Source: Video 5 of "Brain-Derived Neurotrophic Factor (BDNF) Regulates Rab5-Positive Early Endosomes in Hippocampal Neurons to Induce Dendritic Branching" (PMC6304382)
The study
The authors culture hippocampal neurons from rat embryos, treat them with the neurotrophin BDNF, and examine Rab5, a small GTPase of early endosomes, using live imaging, activity probes, protein and mRNA measurements and dendrite morphology.

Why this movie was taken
It is the BDNF-treated half of a pair; Video 4 is the non-stimulated control. A living neuron expressing EGFP-Rab5 was given BDNF (50 ng/mL in the methods), and its cell body was laser-bleached after 5 min of BDNF (fluorescence recovery after photobleaching, FRAP). Single panel, confocal, 60X objective. EGFP-Rab5 is shown in black on white; it can be cytosolic or on vesicles. The display is deliberately oversaturated so that endosomes can be seen, so black areas do not give true intensity. No clock, scale bar or label is visible in the frames supplied. The methods give intervals of 4 s and 7.3 s for different recordings; which applies here, and the total duration, are unsure.

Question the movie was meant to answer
What happens to the EGFP-Rab5 signal in the cell body of a BDNF-treated neuron after it is bleached?

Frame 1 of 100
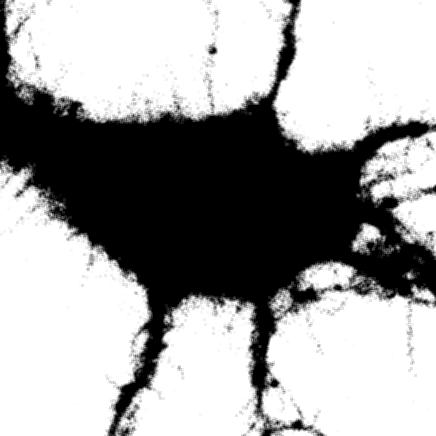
A cultured rat hippocampal neuron, expressing EGFP-Rab5 and exposed to BDNF, fills the field with its cell body and the bases of several dendrites. Rab5 is a small GTPase that cycles. Loaded with GTP, it sits on early endosomes and recruits effectors that tether and fuse incoming vesicles; after GTP hydrolysis, GDI extracts it from the membrane and carries it through the cytosol until an exchange factor reloads it. In other work, BDNF binds TrkB, and the activated receptor is internalised into Rab5-positive endosomes that continue signalling.

Bleaching the soma will destroy fluorescence there without removing the protein, so any returning signal must come from unbleached Rab5 diffusing in, endosomes carried in from dendrites, or, more slowly, new synthesis. Discrete endosomes arriving should look different from a diffuse cytosolic refill.

For now the soma appears unbleached: EGFP-Rab5 signal is continuous through it and into the thick processes, so the unbleached reservoir adjoins the region to be bleached. Because the display is saturated, neither nucleus, cytosol nor individual somatic endosomes can be told apart. Only in the thin neurites do isolated puncta stand out, such as the one above the soma, probably Rab5 endosomes or small varicosities.

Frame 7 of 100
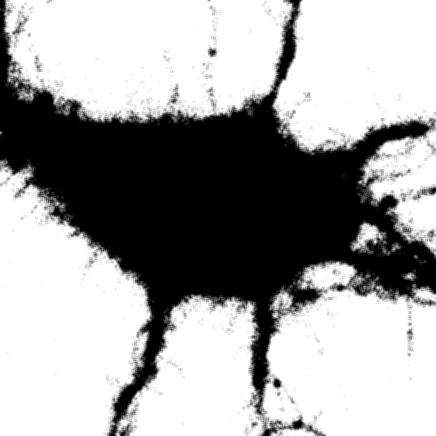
The neuron is still in its pre-bleach state, and its EGFP-Rab5 distribution holds steady: the soma and dendrite bases stay filled to the same outline, with no bleached region yet. This does not mean Rab5 is idle. Individual molecules probably keep cycling between endosome membrane and cytosol, but exchange at steady state leaves the total unchanged, and the saturated display would also hide modest gains or losses in the soma. Bleaching is needed to expose that turnover.

The puncta in the thin neurites, including the one above the soma and the one beside a lower dendrite, stay essentially in place through six intervals (roughly 24 to 44 s, if either published rate applies). That fits tethered or paused early endosomes, or fixed varicosities. In other work, Rab5 endosomes range from stationary to highly processive in axons (PMC6385319), and in hippocampal dendrites they often move in either direction (PMC2724476), so stillness here does not describe all of them. No punctum is seen travelling into the soma, but the saturated dendrites would hide any that did.

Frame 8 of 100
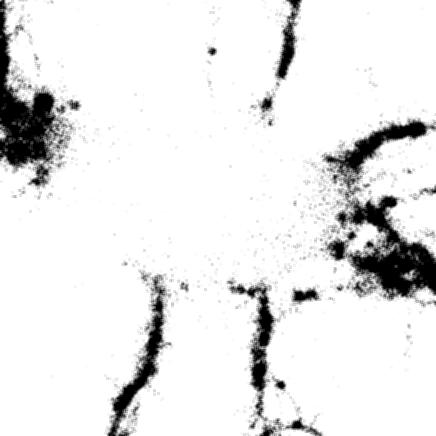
The laser has bleached the EGFP-Rab5 in the soma between these two frames. The cell body is now almost blank while the dendrites keep their signal, so the neuron still has its Rab5, but the somatic copies are dark. Both cytosolic and endosomal pools were hit, since no bright endosomes remain in the centre.

The boundary is graded rather than sharp: a faint, diffuse haze extends into the soma from the thick dendrite bases on either side. Cytosolic Rab5 may already be diffusing inward, although weaker bleaching at the region's edge would look the same. The surviving dendrites also look thinner and patchier, probably because bright soluble Rab5 exchanged with bleached protein during the pulse, or because stray light bleached them.

With that cytosolic veil reduced, compact spots stand out at the dendrite bases, probably Rab5 endosomes just outside the bleached zone. They were hidden by saturation before, so they need not be new arrivals. The punctum above the soma persists in place.

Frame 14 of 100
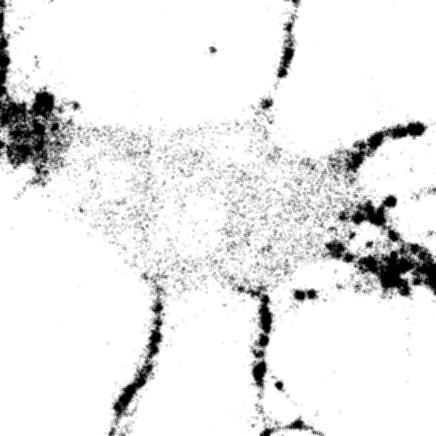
Soluble EGFP-Rab5 is flowing from the dendrites into the bleached soma. The haze strengthens first beside the dendrite bases, mainly on the thicker-branched side, then spans the cell body within about three or four intervals. This supports the earlier suggestion of inward diffusion over weaker bleaching at the edge. The carrier is probably GDI-bound Rab5, since the returning signal is fine and diffuse and no bright endosome is seen crossing into the soma.

The dendrites meanwhile lose their continuous fill and become beaded, as expected if they share their unbleached cytosolic Rab5 with the soma. Imaging bleaching may contribute, because the isolated punctum above the soma also fades. Most remaining spots, probably membrane-bound Rab5 on endosomes, hold position. One exception, at the dendrite base opposite the branched side, appears at the edge of the bleached zone and moves outward within two intervals, so some endosomes are mobile.

A rounded central area stays paler, probably the nucleus, which the returning protein enters poorly. Somatic endosomes have not visibly relit, so reloading of Rab5 onto their membranes is not yet evident.

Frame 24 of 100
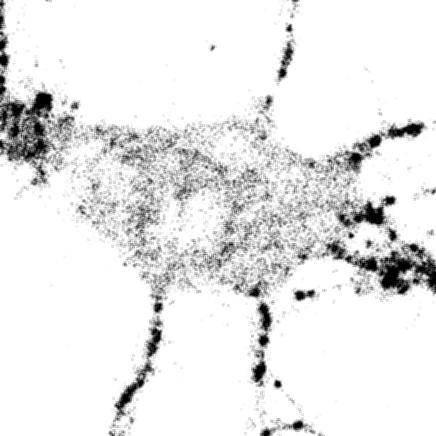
EGFP-Rab5 keeps accumulating in the soma, whose signal roughly doubles over these ten intervals at about two-thirds of the initial rate, so the diffuse refill is still well under way. The early bias toward the thicker-branched side has largely evened out, as expected once soluble Rab5 has spread through the cell body. Meanwhile the large dendrite base on the opposite side thins, and several dendritic segments grow patchier, consistent with continued export to the soma plus some imaging bleaching.

The returning protein is no longer uniform. Mottled densities build around the central pale area and persist from frame to frame, so they are not just noise. Some Rab5 may be reloading onto dim perinuclear endosomes, though cytosol squeezed between organelles would look similar. The pale centre fits a nucleus, but smaller pale patches elsewhere suggest that other structures also exclude Rab5.

A discrete endosome also enters. A bright spot appears just inside the soma from the cluster at the branched dendrite base, and within about three intervals it settles at the soma margin and stays there. It arrives already bright, which fits transport of an unbleached endosome better than relighting in place. Most other dendritic spots stay put, so this is a small addition to the mainly diffuse recovery.

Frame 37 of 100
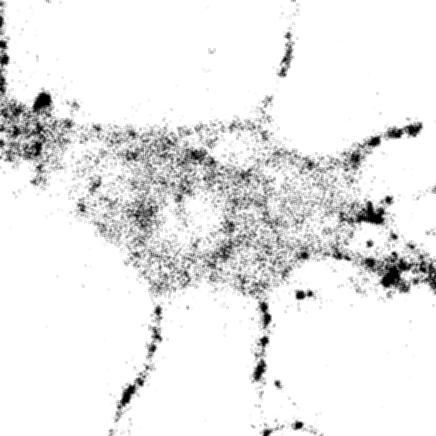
The refill of the soma is slowing toward a limit: its EGFP-Rab5 signal still rises by nearly a quarter over these 13 intervals, but most of that gain comes in the first half, so the dendrites and cell body are probably nearing a shared level of soluble Rab5. Dendritic signal keeps thinning, most clearly in the large base opposite the branched side, through export, imaging bleaching or both.

Somatic Rab5 also becomes more organised. Its mottling coarsens into clumps around the pale presumed nucleus, with a compact density above it and a broader one beside it, while a streak below sharpens and then softens. The density beside the nucleus gains relative to the surrounding cytosol, which strengthens the case for unbleached Rab5 reloading onto perinuclear endosomes, although endosome clustering could contribute.

A second endosome is delivered near frame 34: a bright spot leaves the branched dendrite base, crosses the soma edge within two or three intervals and joins the earlier spot at the margin, which then looks larger. The two may have docked or fused. Another bright spot, at the base of a lower dendrite, stretches along the soma margin, then disappears, perhaps a tubulating endosome or one moving into the soma. Most dendritic spots stay put, so delivery remains minor beside the diffuse refill.

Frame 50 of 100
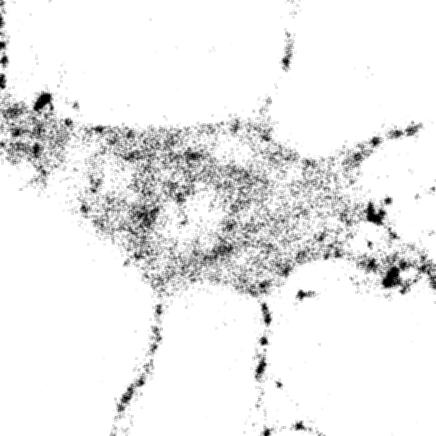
The soma has essentially reached a plateau. Over these 13 intervals its diffuse EGFP-Rab5 barely rises, while the dendrites keep fading, most clearly the upper branched-side dendrite and the opposite base. Soluble Rab5 has probably nearly equilibrated, with any remaining influx offset by imaging bleaching. The saturated pre-bleach display prevents any estimate of how complete recovery is.

Within the soma, Rab5 remains concentrated in the same perinuclear places. The density beside the presumed nucleus becomes darker and more compact although the cytosol barely changes, while those above and below it flicker but hold position. Signal building up in place favours cytosolic Rab5 reloading onto resident endosomes, although crowded organelles or thicker cytoplasm could still contribute.

An endosome can be followed into the soma during this interval. From about frame 40 a bright spot leaves the branched dendrite base, advances in steps with pauses, crosses the edge of the bleached region and by frame 49 stops inside the cell body, having covered roughly an eighth of the soma's length. Such runs and pauses fit motor-driven transport, though no motor is labelled. The endosome that arrived earlier keeps its place at the margin, and another spot flickers nearby. Most dendritic puncta stay put as they dim, so delivery adds single endosomes rather than bulk signal.

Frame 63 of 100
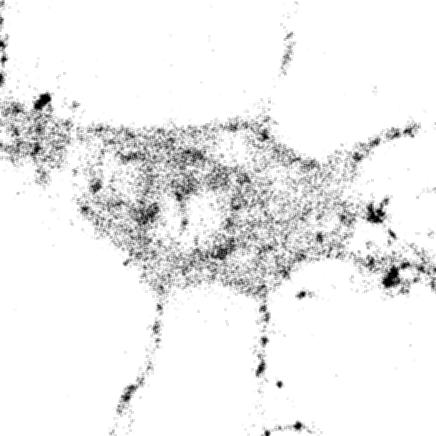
The soma holds its plateau: diffuse EGFP-Rab5 shows no clear further rise, while the thin dendrites keep dimming and their fill breaks up. With little net gain left in the soma, imaging bleaching now probably accounts for more of this loss than export does.

Rab5 stays concentrated at the same perinuclear sites. The density beside the presumed nucleus persists throughout, and a spot nearer the soma's edge, on the side of the opposite dendrite base, becomes more compact and brightens by about a fifth without a visible inward track, although the cytosol around it does not rise. Both fit resident endosomes exchanging Rab5 with the cytosol, though local clustering remains possible. The streak below varies too much in sharpness to count as steady loading.

The endosome that entered from the branched dendrite stays parked where it stopped, so arrival was followed by anchoring rather than a continuous run to the nucleus. Small spots recur within the pale centre, perhaps endosomes above or below the nucleus or in a fold of its envelope. The large dendritic clusters stay anchored, and no further endosome is seen entering the soma in this interval.

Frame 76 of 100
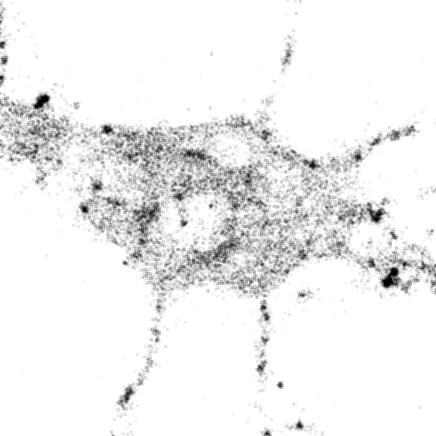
The soma has passed its plateau and begins to lose EGFP-Rab5: its diffuse signal falls by about 6% over these intervals. With the dendrites nearly drained of continuous fill, imaging bleaching probably now exceeds residual influx. Thin dendrites and their spots keep dimming in place, and the cluster on the branched side loses its fine extensions, probably by fading.

An endosome enters from the dendrite base opposite the branched side. A bright spot appears near the edge of the bleached region at about frame 64, runs along the upper soma margin through frame 71, and by frame 72 meets a dim spot that was already sitting there. A single compact spot then remains and shifts slightly farther along the margin. This fits directed transport followed by docking or fusion with a resident endosome, although two endosomes within the resolution limit would look the same. The endosome that earlier entered from the branched side shifts slightly, then becomes hard to separate from the cytosol.

The density beside the presumed nucleus persists, keeping its contrast with the cytosol, while the compact part of the streak below spreads into a band along the nuclear edge. One spot within the pale centre stays fixed throughout, making noise unlikely; it may be an endosome above, below or in a fold of the nucleus.

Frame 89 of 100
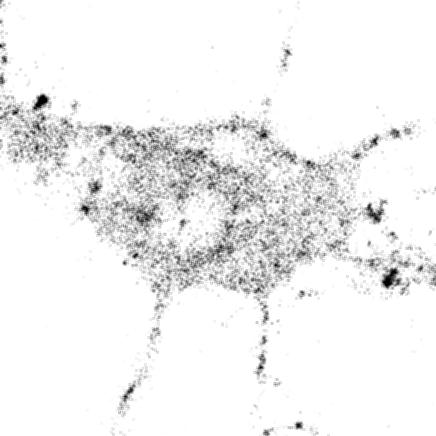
The soma keeps losing EGFP-Rab5, with its diffuse signal down by about another 6% in this interval. The dendrites give no sign of a fresh supply: their fill keeps breaking up, and the cluster on the branched side loses its faint connection to the soma, probably as the surrounding cytosolic signal fades. Imaging bleaching therefore probably outpaces any residual influx.

The somatic pattern persists. The density beside the presumed nucleus tightens and loosens without leaving its site, and its contrast with the cytosol stays constant as both fade, as expected for resident endosomes at balance with the soluble pool. One spot at the soma's edge, on the side of the opposite dendrite base, brightens further in place against this general decline, so Rab5 may still be loading onto it, or small endosomes may be joining it unseen.

The recently arrived endosome stays compact on the upper margin. The fixed spot within the pale centre weakens midway but returns in the same place. A smaller one nearby does not persist, so it cannot be counted as an endosome. The large dendritic clusters remain anchored, and no new punctum can be followed into the soma in this interval.

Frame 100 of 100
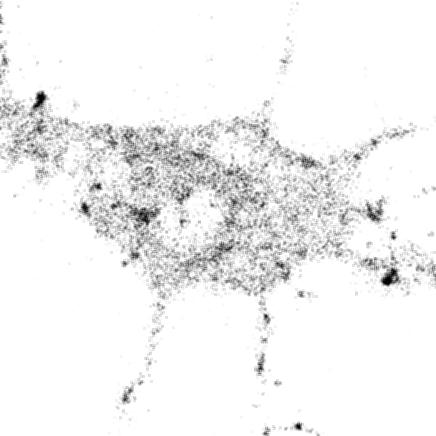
The neuron ends the recording still losing somatic EGFP-Rab5, which falls by about another 6% to nearly a fifth below its peak, with no second wave of recovery. The thin dendrites still dim: the upper branched-side process loses most of its distinct spots, and the neurite above the soma has nearly faded. Imaging bleaching probably dominates now.

The density beside the presumed nucleus keeps its place and its contrast with the cytosol while tightening and loosening, and the band along the lower nuclear edge briefly compacts, then narrows to a streak. The spot within the pale centre stays put but ends weaker. This fits resident endosomes shifting locally or through focus while exchanging Rab5 with cytosol, although their membrane identity remains unproven.

Overall, the soma recovered mainly through a diffuse refill, accompanied by Rab5 gathering at fixed perinuclear sites. A few bright endosomes also travelled in from the dendrite bases and stopped near the soma margin, too few to explain the recovery. New synthesis probably contributed little to the early rise. Whether BDNF increased Rab5 mobility, endosomal loading or delivery requires quantitative comparison with unstimulated neurons.

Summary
Rab5 cycles between early endosome membranes and a soluble, probably GDI-bound pool, so bleaching the soma of this BDNF-treated neuron tests how quickly unbleached copies replace the dark ones. EGFP-Rab5 was steady through frames 1–7, and the soma was bleached between frames 7 and 8. By frame 14 (about 0.4–0.9 min after the bleach at 4 or 7.3 s per frame, if either applies), a diffuse signal had entered from the dendrite bases and spanned the soma, as expected for cytosolic diffusion. It reached half its peak near frame 16 and slowed by frame 37 (about 2–3.5 min), while Rab5 concentrated in perinuclear clumps, probably by reloading onto resident endosomes. The soma plateaued around frames 40–63, then declined steadily to nearly a fifth below its peak at frame 100 (about 6–11 min), probably through imaging bleaching. Dendrites faded throughout, through export plus imaging bleaching. At least four bright endosomes moved from dendrite bases into the soma margin (frames 18–21, 33–36, 40–49 and 64–72), two of them joining a spot already there.

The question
The movie answers this partly. After bleaching, somatic EGFP-Rab5 recovers mainly by a diffuse refill that is continuous and decelerating (frames 8–40), with perinuclear densities and spots gaining contrast until about frame 50, then a plateau and a decline. Individual endosomes also arrive from dendrites, but they are too few to account for the recovery. Recovery is incomplete: the soma is saturated in frame 1 but only speckled at frame 50 and after. Saturation hides the missing fraction, and the shortfall need not mean immobile Rab5, because bleaching destroyed much of the cell's fluorescent pool. The uncertain interval prevents a rate, and imaging bleaching lowers the plateau. In the unstimulated neuron of Video 4 the soma also refills diffusely, and a bright spot moves at its edge, so neither feature is shown to depend on BDNF. Differences in expression and display prevent comparing the two levels; that needs unsaturated, bleach-corrected curves and endosome tracks from many treated and control cells.

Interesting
1. Endosomes enter from the dendrite bases in short runs, then stop near the soma margin, and two meet a spot already there (frames 36 and 72). This could be transport followed by docking or fusion, perhaps carrying signalling receptor. Confidence is high that spots move in, and low on fusion and cargo. Labelled BDNF or TrkB, faster unsaturated imaging and a dynein inhibitor would test it. The large clusters at opposite dendrite bases instead stay anchored; their dark cores shrink steadily to frame 100, so they may simply have started brighter.

2. The density beside the presumed nucleus relights in place and gains on the cytosol until about frame 50, then keeps a constant contrast. A spot at the soma's edge brightens in place until about frame 89. Both could be resident endosomes reloading Rab5, at moderate confidence. The streak below the nucleus reaches its contrast by about frame 24 and gains no more, so it could be thicker or crowded cytoplasm. Soluble EGFP as a volume control, with labelled TrkB or transferrin, would separate these.

3. The pale area called the nucleus spans only about a quarter of the soma's length, small for a whole neuronal nucleus, and other pale areas lie nearby. The slice may graze the nucleus, or some of these areas may be vacuoles. A spot persists inside the main one, perhaps an endosome above, below or in a nuclear fold. Confidence is low. DNA and membrane dyes with z-stacks would resolve this.

